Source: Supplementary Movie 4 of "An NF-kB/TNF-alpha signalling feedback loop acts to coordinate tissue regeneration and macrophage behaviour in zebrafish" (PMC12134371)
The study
The authors cut the tailfin of living zebrafish larvae, film macrophages responding to the injury, and test what NF-kB and TNF-alpha signalling do in these cells, using inhibitors, mutants and transgenic lines.

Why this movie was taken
It is one of the movies testing tnfa reporter activity in macrophages under NF-kB inhibitors. The larva (about 3 days old; the Methods say 2) was cut and treated with 300 µM JSH-23, which blocks nuclear translocation of the NF-kB subunit p65. Macrophages are red (fms:gal4; UAS:NfsB-mCherry); green is the tnfa:egfp reporter of tnfa expression. The legend does not say what the other green structures are. Single view, injury at the bottom. The clock is in hours:minutes, 00:00 to 02:10 over 131 frames, so about 1 min per frame; how long after the cut it starts is not stated. No scale bar is given. An untreated larva is in another movie.

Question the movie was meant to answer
Under JSH-23, do macrophages near the injury show tnfa reporter signal, and does this change over time?

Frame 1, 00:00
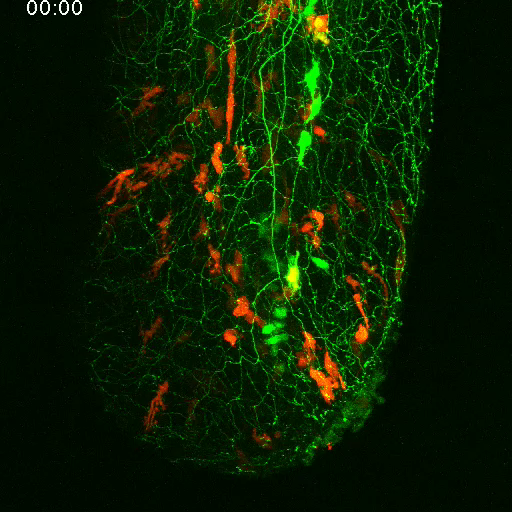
The system is the wounded tail of a larval zebrafish, where resident and recruited macrophages crawl through the thin fin tissue toward damage signals, clear debris and can switch on inflammatory genes. Normally, wound and microbial cues free NF-kB p65 to enter the nucleus and drive targets such as tnfa. JSH-23 should block that entry, so the movie asks whether mCherry macrophages can still turn on tnfa:egfp. Since eGFP takes time to mature and is long-lived, its brightness lags behind transcription and reports past activity.

Macrophages already populate the tail, with a group lying close to the ragged tissue at one side of the cut end, so the response is under way. Some elongated or branched mCherry cells may instead be xanthophores, which csf1ra (fms) regulatory DNA also labels (PMC10997200); only movement will tell. Most cells, including the wound group, show mCherry with little clear eGFP. The main exception is a cell in the distal midline carrying both signals strongly; another lies farther toward the trunk. These may have expressed tnfa before the drug acted, or escaped the block, though a projection could also overlay two cells.

The fine, beaded eGFP network resembles sensory axons in the skin, and the bright mCherry-negative cells along the midline are unidentified; neither should be counted as macrophage response.

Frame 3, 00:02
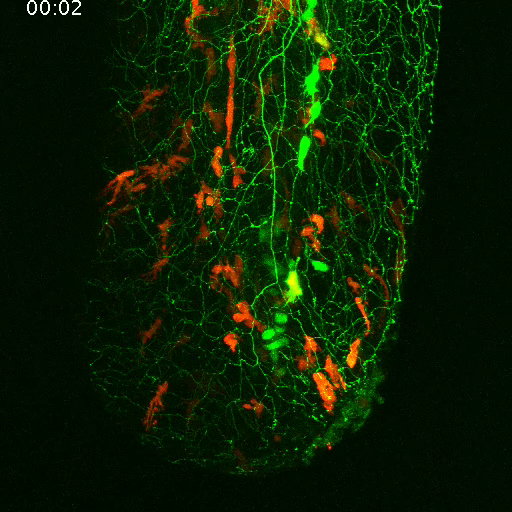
JSH-23 has not paralysed the macrophages: they crawl and reshape within two minutes, faster than a new round of tnfa transcription and eGFP maturation could show. Beside the ragged cut tissue, a rounded mCherry macrophage pulls clear of a slender neighbour, elongates and moves toward the group near the edge. Another close to the cut end moves back toward the trunk, so traffic is not simply wound-directed. This speed probably reflects actin remodelling that needs no new gene expression.

The distal midline cell extends a splayed, distal-facing front, and its mCherry and eGFP change shape together. That favours one tnfa reporter-positive macrophage over two overlaid cells. The trunkward example needs correcting: an mCherry macrophage with little eGFP slides away from it, so part of that earlier double signal was overlap, although the cell left behind still carries both. No other macrophage clearly gains eGFP, which over this interval says little about whether the block works.

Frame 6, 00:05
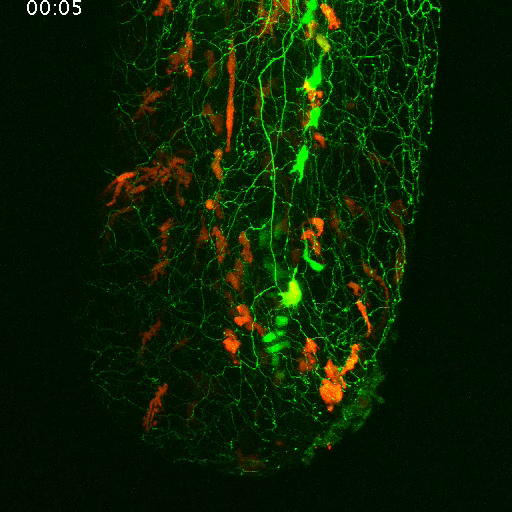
Under JSH-23 the macrophages still gather. Beside the ragged tissue, one rounds briefly, then stretches until it touches the group, while the large elongated cell there contracts into a compact body. Along one side of the midline several macrophages stream distally, and one reaches another compact cell. The cell that earlier turned trunkward near the cut end probably reversed and spread at the edge. Attractant sensing and actomyosin motility therefore seem intact, as expected if the drug acts mainly on p65-driven transcription.

The tnfa reporter-positive midline macrophage retracts into a rounder shape with short spikes but barely travels. No macrophage clearly switches on eGFP. Farther trunkward, an mCherry macrophage slides across a bright eGFP cell, so their transient double signal is overlap.

The earlier grouping of the mCherry-negative midline cells needs refining: some reshape or shift like motile leukocytes, perhaps macrophages with silenced UAS, whereas the distal oval stack stays still.

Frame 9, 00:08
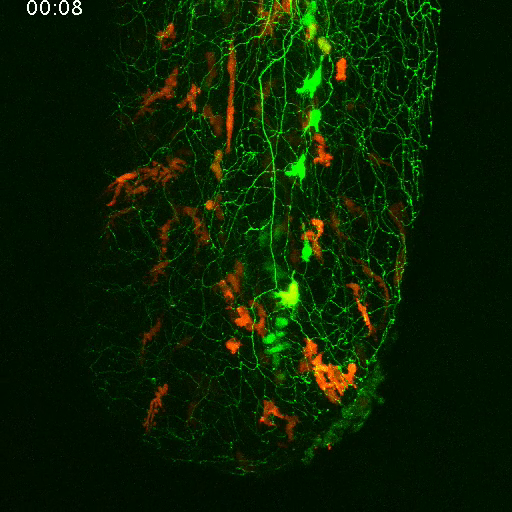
Macrophages under JSH-23 can leave a contact and migrate quickly toward the injury. The compact cell beside the midline, which another macrophage had just reached, was two cells in contact: one separates and runs distally over several body widths, while its partner stays rounded and almost still. Near the cut end the runner meets a second, dimmer macrophage already lying there, and the touching pair looks like one forked cell. Closer to the trunk, other macrophages also advance distally.

Beside the ragged tissue, the group briefly stretches toward the edge, then throws out broad arms and draws back until it touches the neighbouring pair. This is probably local probing or cell-to-cell contact; engulfment is not visible.

The tnfa reporter-positive macrophage reshapes its protrusions but stays put. No wound-side macrophage clearly gains eGFP, and the bright specks over the group may be overlying axons. Along the midline, an mCherry macrophage looks doubly labelled only while crossing a bright mCherry-negative cell, then emerges without obvious eGFP. Another mCherry-negative cell contracts, supporting motile leukocyte identity. Eight minutes is still too short to judge tnfa induction.

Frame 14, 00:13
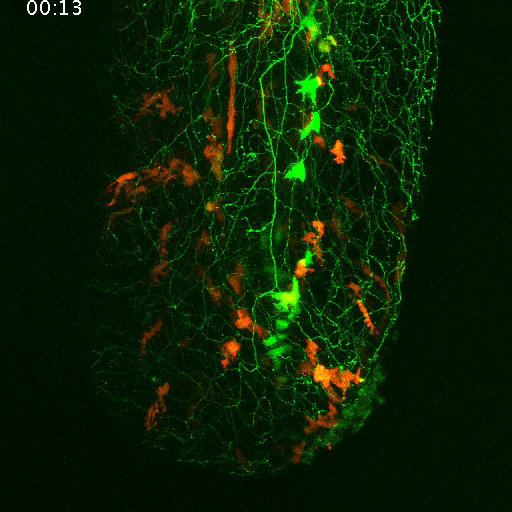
Under JSH-23, recruitment from the trunk side looks sustained: macrophages advance distally in loose single file beside the midline. The leader runs many body widths in five minutes, passing two mCherry-negative cells; a second follows and a third enters behind. This may reflect a shared tissue route or attractant gradient. On the other flank, two more travel distally and join largely stationary macrophages.

The leader shows double signal only while crossing the second mCherry-negative cell, then emerges mostly mCherry, which again fits overlap, not tnfa induction.

Near the cut, the pair that had touched separates within a minute, and both macrophages move along the edge to the ragged tissue, one approaching the wound-side group as a group member stretches out toward it. Contact at the edge is therefore brief and does not hold the cells in place. The group compacts and part looks yellower, but thickness or overlying axons could explain that. The tnfa reporter-positive macrophage extends a trunkward arm without leaving; no clear new eGFP-positive macrophage appears.

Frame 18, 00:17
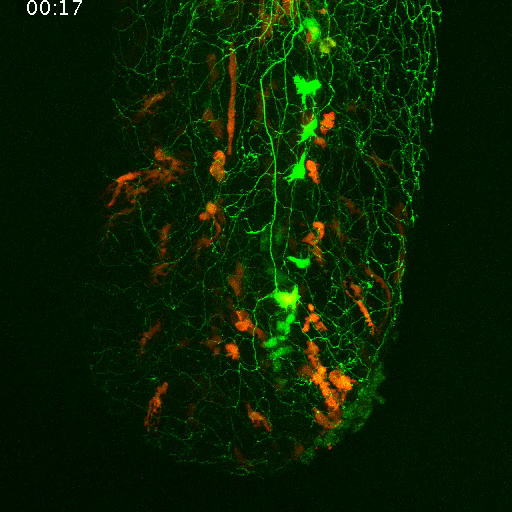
Recruitment continues under JSH-23, feeding the wound-side group, which now tightens into a near-continuous chain along the ragged tissue. The leading midline macrophage leaves the mCherry-negative cell carrying no obvious eGFP, confirming overlap, then runs distally and spreads a forked front just short of the chain. The second reaches another mCherry-negative cell, briefly overlaps it and settles alongside; the third advances behind it. On the other flank, one macrophage leaves the branched cluster to join a compact cell distally, while another arrives from the trunk side.

The partner I called rounded and nearly still was probably more than one cell: it stretches distally and a macrophage separates, travelling toward the cut end while a compact body remains. Repeated contact and release suggests transient adhesion, perhaps a pause for probing.

The tnfa reporter-positive macrophage retracts its trunkward arm but holds position. No wound-side macrophage clearly gains eGFP, so arrival there has not yet been matched by visible reporter induction; seventeen minutes remains too short to credit the drug.

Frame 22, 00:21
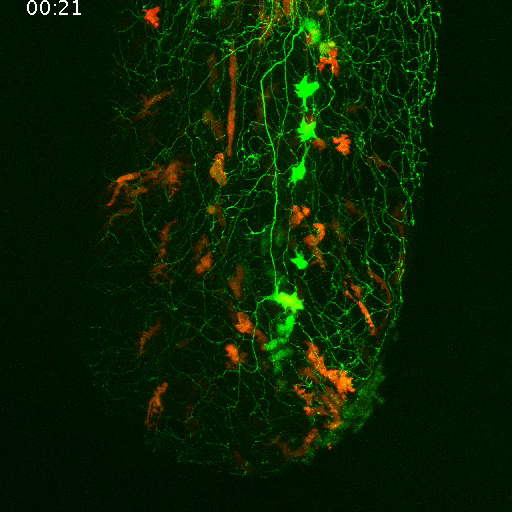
Under JSH-23 the macrophages still complete the journey to the wound side: in four minutes the leader compacts, advances and merges visually with the group beside the ragged tissue. The group then spreads ruffled, fan-like protrusions, a change from chain to sheet that fits active actin remodelling and perhaps debris probing, although no uptake is visible. Another macrophage reaches the cut margin and stretches along it, touching the ragged tissue.

Supply continues behind them. The second midline macrophage leaves its mCherry-negative neighbour without obvious eGFP and stops near a curled, stationary cell, while the third turns sideways, so the shared route is not fixed. New macrophages enter from the trunk. On the other flank, one slides distally off a small rounded body that stays weakly double-labelled, and could be a reporter-positive cell or autofluorescent material.

The tnfa reporter-positive macrophage stretches distally without leaving. The mCherry-negative cells reshape and hardly travel over these four minutes, but one of the trunkward cells has moved about one cell width distally since 00:00, more than nearby axons, so slow migration rather than patrolling in place is possible. No wound-side macrophage clearly gains eGFP.

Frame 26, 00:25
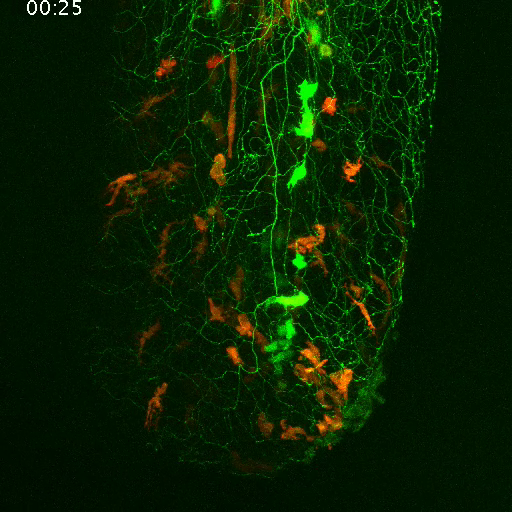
Under JSH-23 the wound-side macrophages are not fixed in their assembly: the sheet loosens within four minutes into individual cells with broad lobes, so earlier merging was close packing or overlap, not fusion. The cell lying along the cut margin first draws into the group, then macrophages spread back along the margin. One of these is a new arrival that slipped away from the compact body left of the midline stack and ran distally, repeating the contact-and-release pattern.

Recruitment continues behind. On that flank, a macrophage leaves the branched cluster for the small double-labelled body, and another advances toward the cells near the stack. The second midline macrophage joins the curled cell, while a newcomer briefly overlaps an mCherry-negative cell and emerges without obvious eGFP. Two mCherry-negative cells extend into contact.

The tnfa reporter-positive macrophage smooths into a crosswise bar but stays. Wound-side cells look slightly yellower than trunk newcomers, which could be weak eGFP, autofluorescence or overlying axons; none clearly brightens.

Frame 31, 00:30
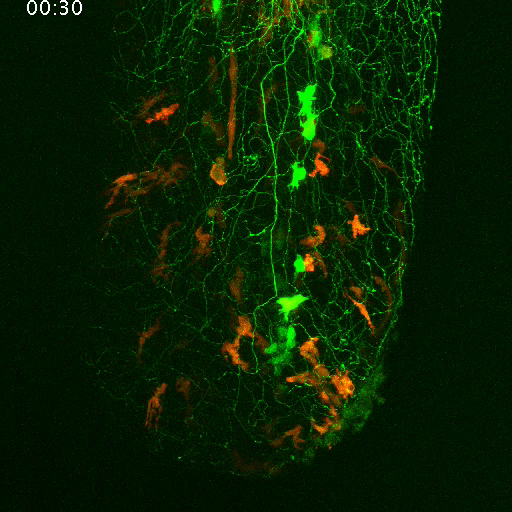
Under JSH-23, macrophages keep moving along the midline and meet the mCherry-negative cells without any lasting change in reporter. The newcomer crosses the contacting pair, looks double-labelled for about a minute, then emerges mostly mCherry and continues to the next such cell. Farther distally, the second midline macrophage leaves its curled neighbour, passes over or around a compact mCherry-negative cell and ends up pressed against its other side. Brief surface probing is plausible, but a projection cannot prove contact.

Other macrophages advance distally on both flanks, and one reaching the cells beside the stack spreads into a branched cluster. The wound-side group packs together, then extends arms again. One dim cell from the cut margin probably crosses to the opposite side, so reaching the wound group does not mean staying there.

The tnfa reporter-positive macrophage changes from a bar to a distally pointed triangle, still bright and still in place. No other macrophage convincingly gains eGFP; at thirty minutes, reporter delay remains as good an explanation as p65 inhibition.

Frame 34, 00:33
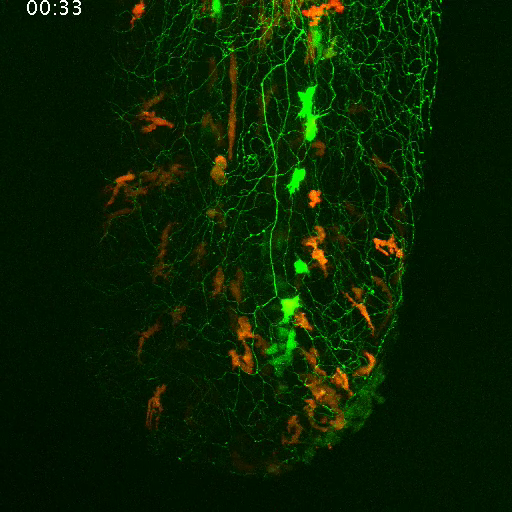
Under JSH-23, macrophages also leave the wound area, so traffic there now runs both ways. One wound-side macrophage stretches trunkward, breaks free and stops against the tnfa reporter-positive cell, which has compacted in place. On the opposite flank, the dim macrophage that probably crossed from the cut margin runs trunkward over several body widths. Such reverse migration may reflect local attractant saturation or simple exploration. Another cell leaves the group sideways along the ragged tissue, while those remaining enclose dark spaces with curved arms; this could be probing or engulfment, but no uptake is visible.

Supply continues: two macrophages enter from the trunk, and the midline newcomer leaves its mCherry-negative neighbour, extends and then rounds up farther distally. The second midline macrophage also detaches from its mCherry-negative neighbour and rejoins the curled cell. Neither keeps obvious eGFP after these contacts, and the departing wound cells show no clear tnfa reporter either, so time spent at the wound has not visibly switched it on.

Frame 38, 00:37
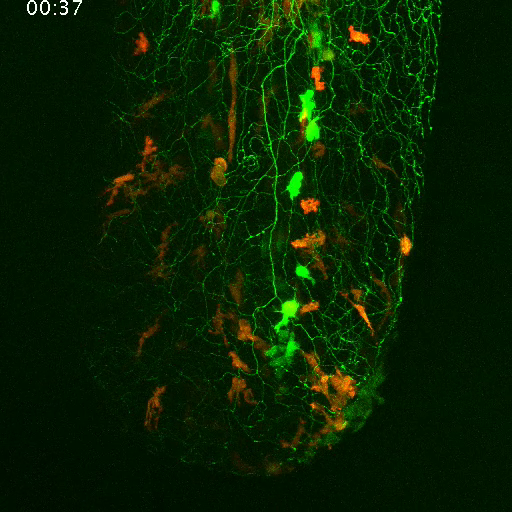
Under JSH-23, a macrophage that left the wound probes the tnfa reporter-positive cell and then withdraws: it spreads along its side, briefly lies across it, and pulls back as a short bar still without obvious eGFP. The brief increase in double signal was therefore overlap; the reporter-positive cell itself stays put and extends a thin distal process.

At the ragged tissue, a hooked macrophage from the margin rejoins the group, which tightens again. Its yellow edge spots come and go within a minute or two, so they are weak evidence for induction. On the opposite side of the stack, another clustered pair separates, one cell moving distally and spreading arms. A lacy macrophage reaches the lateral fin margin and rounds up; its brighter, yellower look probably reflects thickness and overlying axons.

Two trunk newcomers diverge, one sideways and one down the midline past an mCherry-negative cell, emerging without clear eGFP. Migration and contact remain active, with no convincing new tnfa reporter.

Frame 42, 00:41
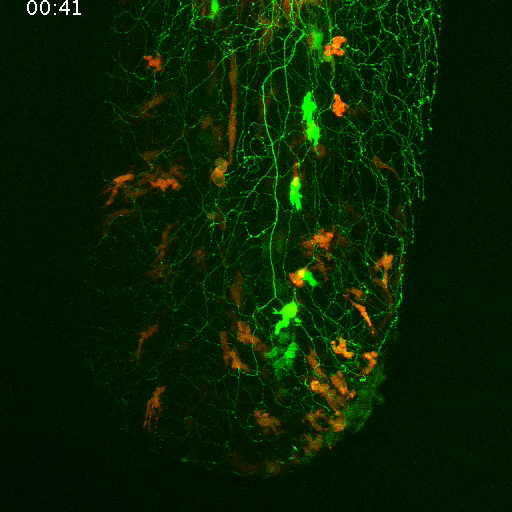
Under JSH-23, trunkward movement away from the wound proves reversible: the macrophage that probed the tnfa reporter-positive cell turns around and runs distally, spreading just short of the wound-side group. This favours local exploration over committed departure. The group stretches toward the lateral margin and leaves a cell there, while on the other side of the midline stack a macrophage advances to the cut edge.

Along the midline, macrophages visit mCherry-negative cells in relay. One slips out between the trunkward pair without obvious eGFP, curls, and reaches the next such cell; farther distally, a macrophage rounds off from the curled pair and lies across the compact mCherry-negative cell as the midline newcomer takes its place. Their present double signal sits only at the overlaps. Another newcomer bypasses the pair, so contact is not obligatory.

The lateral-margin macrophage crawls inward and loses its yellower look, supporting thickness or overlap. The reporter-positive cell extends side arms but stays; no convincing new tnfa reporter appears.

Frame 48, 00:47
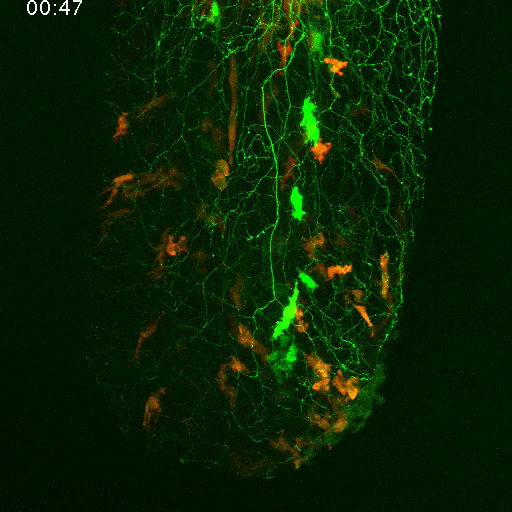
Under JSH-23, macrophages keep patrolling and regrouping without a lasting gain in tnfa reporter. One leaves the branched cluster on the flank, runs distally in about five minutes and spreads beside an elongated cell. At the trunkward mCherry-negative pair, a macrophage slides along one side and reaches the distal tip without obvious eGFP. Another retreats trunkward from the next such cell, then comes back, so movement between them is exploratory rather than strictly distal.

The macrophage lying across the compact mCherry-negative cell slips off and settles against the tnfa reporter-positive cell, which stretches into a spindle in place. That cell's own mCherry still fills its body as it changes shape, several-fold above the mCherry-negative cells, but is about half as bright as at 00:00. A stationary mCherry cell has faded to a similar degree, so bleaching explains the loss and the cell remains a reporter-positive, fms-expressing cell, most likely a macrophage.

At the wound, a cell elongates along the lateral margin, briefly looks yellower, then rejoins the group; the change is too short-lived to suggest new eGFP synthesis. Another reaches the group from the opposite side of the stack, and macrophages spread along the cut edge.

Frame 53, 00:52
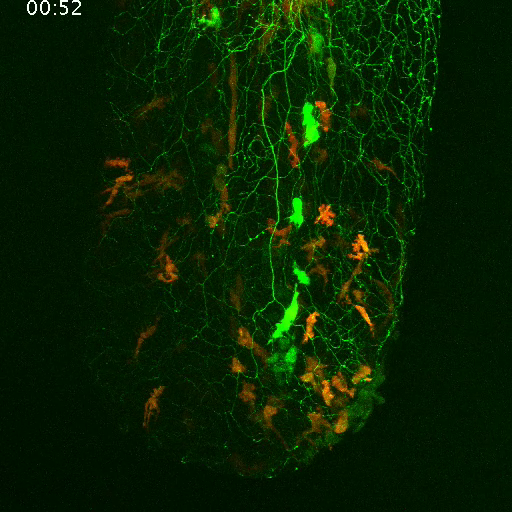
Under JSH-23, macrophages keep patrolling quickly, and contact with eGFP cells still leaves no lasting tnfa reporter. The one at the tip of the trunkward mCherry-negative pair lets go and bypasses the next such cell; another slides along that cell and spreads beyond it. A newcomer turns yellow only while crossing the pair at 00:51, then lies beside it mostly mCherry a minute later. The macrophage beside the bright distal spindle also steps away without obvious eGFP.

On the opposite flank, a macrophage slides out of the rounded double-labelled body, leaving a dimmer one, so some of its mCherry was overlap. Near the trunk, the small, weakly double-labelled round cell present from the start is briefly hidden by a passing macrophage, and from 00:48 a pear-shaped body lies just distal to it along an axon. This is probably the same cell elongating, not new reporter expression, and it may be only autofluorescent.

At the wound, the group opens into separate cells, one probably withdrawing from the cut edge, while the hooked form beside the stack resolves into two macrophages. None clearly gains eGFP.

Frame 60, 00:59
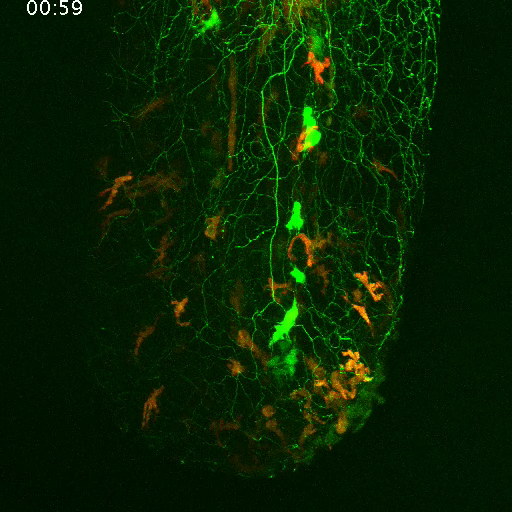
Under JSH-23, macrophages keep joining the wound group while others still explore in both directions. The one that stepped away from the bright distal spindle runs into the group within about four minutes and shows no obvious eGFP. From the group, a macrophage stretches to the lateral margin, then curls back into a lobed, frilly cell on its trunkward side. It looks yellower throughout, but its mCherry brightens too, and it lies over axons and near eGFP-positive ragged tissue, so it is a candidate to follow, not clear tnfa induction.

Near the cut end, another macrophage pulls in its processes and rounds into a smooth ball from about 00:53, still round at 00:59. Its cortex has probably contracted all round; phagocytic load, division or stress could cause this.

Along the midline, a macrophage moves trunkward, turns back, touches an mCherry-negative cell and arches distally, double-labelled only during overlap. A trunk newcomer behaves similarly. Macrophages on both flanks also advance.

The pear-shaped cell has thinned along the axon and nearly faded; stable eGFP would not decay this fast, so it probably spread thin or left the imaged depth. The spindle thickens but stays. Nearly an hour in, tnfa reporter remains unchanged in most wound-side macrophages.

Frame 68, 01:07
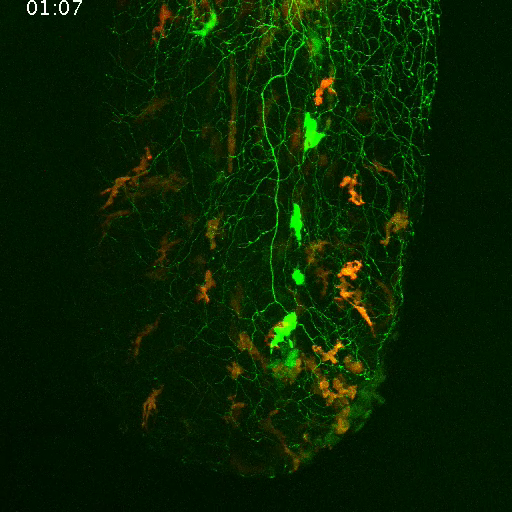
Under JSH-23, the candidate wound-side macrophage keeps its mixed tint when it moves: it crawls off the lateral margin, away from the ragged tissue, and spreads into an X within about five minutes. The yellowest spot stays behind at the margin, but the cell's eGFP-channel signal above the underlying tissue is about 0.4 of its mCherry before the move and nearly 0.5 as an X. A similarly bright macrophage near the trunk shows about 0.25, and one on the flank nearly 0.4. Overlap alone therefore does not explain the tint; weak tnfa reporter, autofluorescence or bleached mCherry could.

The rounded macrophage near the cut becomes irregular and spreads again by 01:03, so rounding was reversible, not division or death.

Macrophages also leave the midline and mCherry-negative cells sideways. The arched one skirts the compact cell and joins two flank macrophages in a short chain. The one beside the trunkward pair slips off its distal tip toward the same flank, without obvious eGFP. On the opposite flank, one moves inward and slightly trunkward.

A dim macrophage slides onto the bright distal spindle, adding patchy mCherry over the spindle's own faint signal. A faint, yellowish cell appears near the lateral margin, too quickly for new synthesis; it probably moved in among the axons.

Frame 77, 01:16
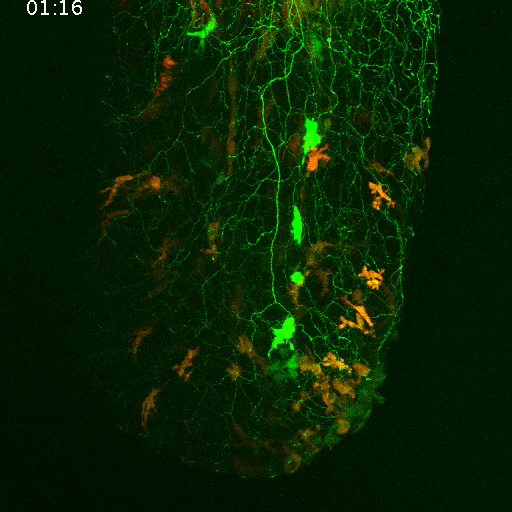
Under JSH-23, macrophage contact with the mCherry-negative cells still gives only transient double signal. A midline newcomer reaches the trunkward pair by 01:10, looks strongly yellow while crossing it at 01:13 to 01:14, then emerges distally at 01:16 mostly mCherry. The dim macrophage also leaves the bright distal spindle, moving trunkward toward the compact cell. Without it, the spindle keeps only faint mCherry, still above the mCherry-negative cells; its steady dimming matches bleaching in stationary cells, so it may well be a reporter-positive macrophage that was bright before filming began.

The faint yellowish cell is another candidate: it stretches along the lateral margin, travels several body widths trunkward and keeps its tint. Moving signal argues against fixed axons alone, but weak eGFP, autofluorescence or bleed-through remain possible, and it is leaving the wound.

The flank chain separates, one member moving laterally, while the X-shaped macrophage joins the wound group. On the opposite flank, a macrophage runs distally. Motility persists; wound-side macrophages show no convincing new reporter.

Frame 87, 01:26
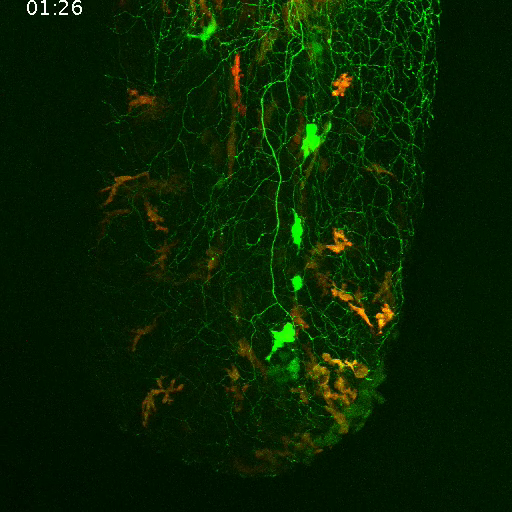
Under JSH-23, macrophages reverse direction readily, so a cell's current heading is a poor guide to its destination. The macrophage that had just passed the trunkward mCherry-negative pair goes back along it, looks yellow only at the overlap, and leaves trunkward by 01:21 mostly mCherry, having gained no lasting tnfa reporter. The faint yellowish cell, which I described as leaving the wound, turns inward, then runs distally along the lateral margin and ends near two brighter macrophages. It keeps its tint throughout, so the signal belongs to the cell, but stays too dim to separate weak eGFP from autofluorescence or bleed-through.

Those two macrophages now nearly touch as one swings round the other, and another approaches from the trunk side. On the opposite flank, one stretches distally to join a neighbour. From the trunk, an elongated, deeply mCherry macrophage arrives within about five minutes, so recruitment continues. Wound-side cells still look yellower than this newcomer, but none clearly brightens, leaving weak earlier expression or overlying eGFP possible.

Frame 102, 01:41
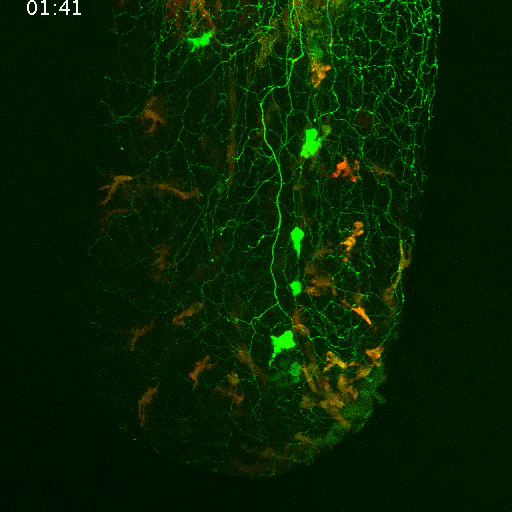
Under JSH-23, a freshly arrived macrophage crosses the midline and meets the trunkward mCherry-negative pair without acquiring lasting tnfa reporter. It runs distally, stretches sideways by 01:31, passes the pair's distal end at 01:33 to 01:34 and emerges on the opposite flank, still deeply mCherry. A yellower macrophage approaches the pair's trunkward side, then backs away, so its probing is also reversible.

The faint yellowish cell turns trunkward again along the lateral margin. It brightens in both channels as it compacts into a bar around 01:34 to 01:36, then dims as it stretches by 01:41; changing thickness explains this better than rapid eGFP synthesis. Its tint persists, leaving it a candidate for weak reporter, though autofluorescence remains possible. Its bright neighbour separates by 01:31 and probably joins the wound group.

On the other flank, the branched form near the cut resolves into two macrophages, one moving inward, while another macrophage advances distally. In the wound group, a macrophage parked against the ragged tissue rounds up at about 01:35, then draws out again within minutes. The group rearranges without a clear rise in reporter, so motility and visible tnfa induction remain uncoupled here.

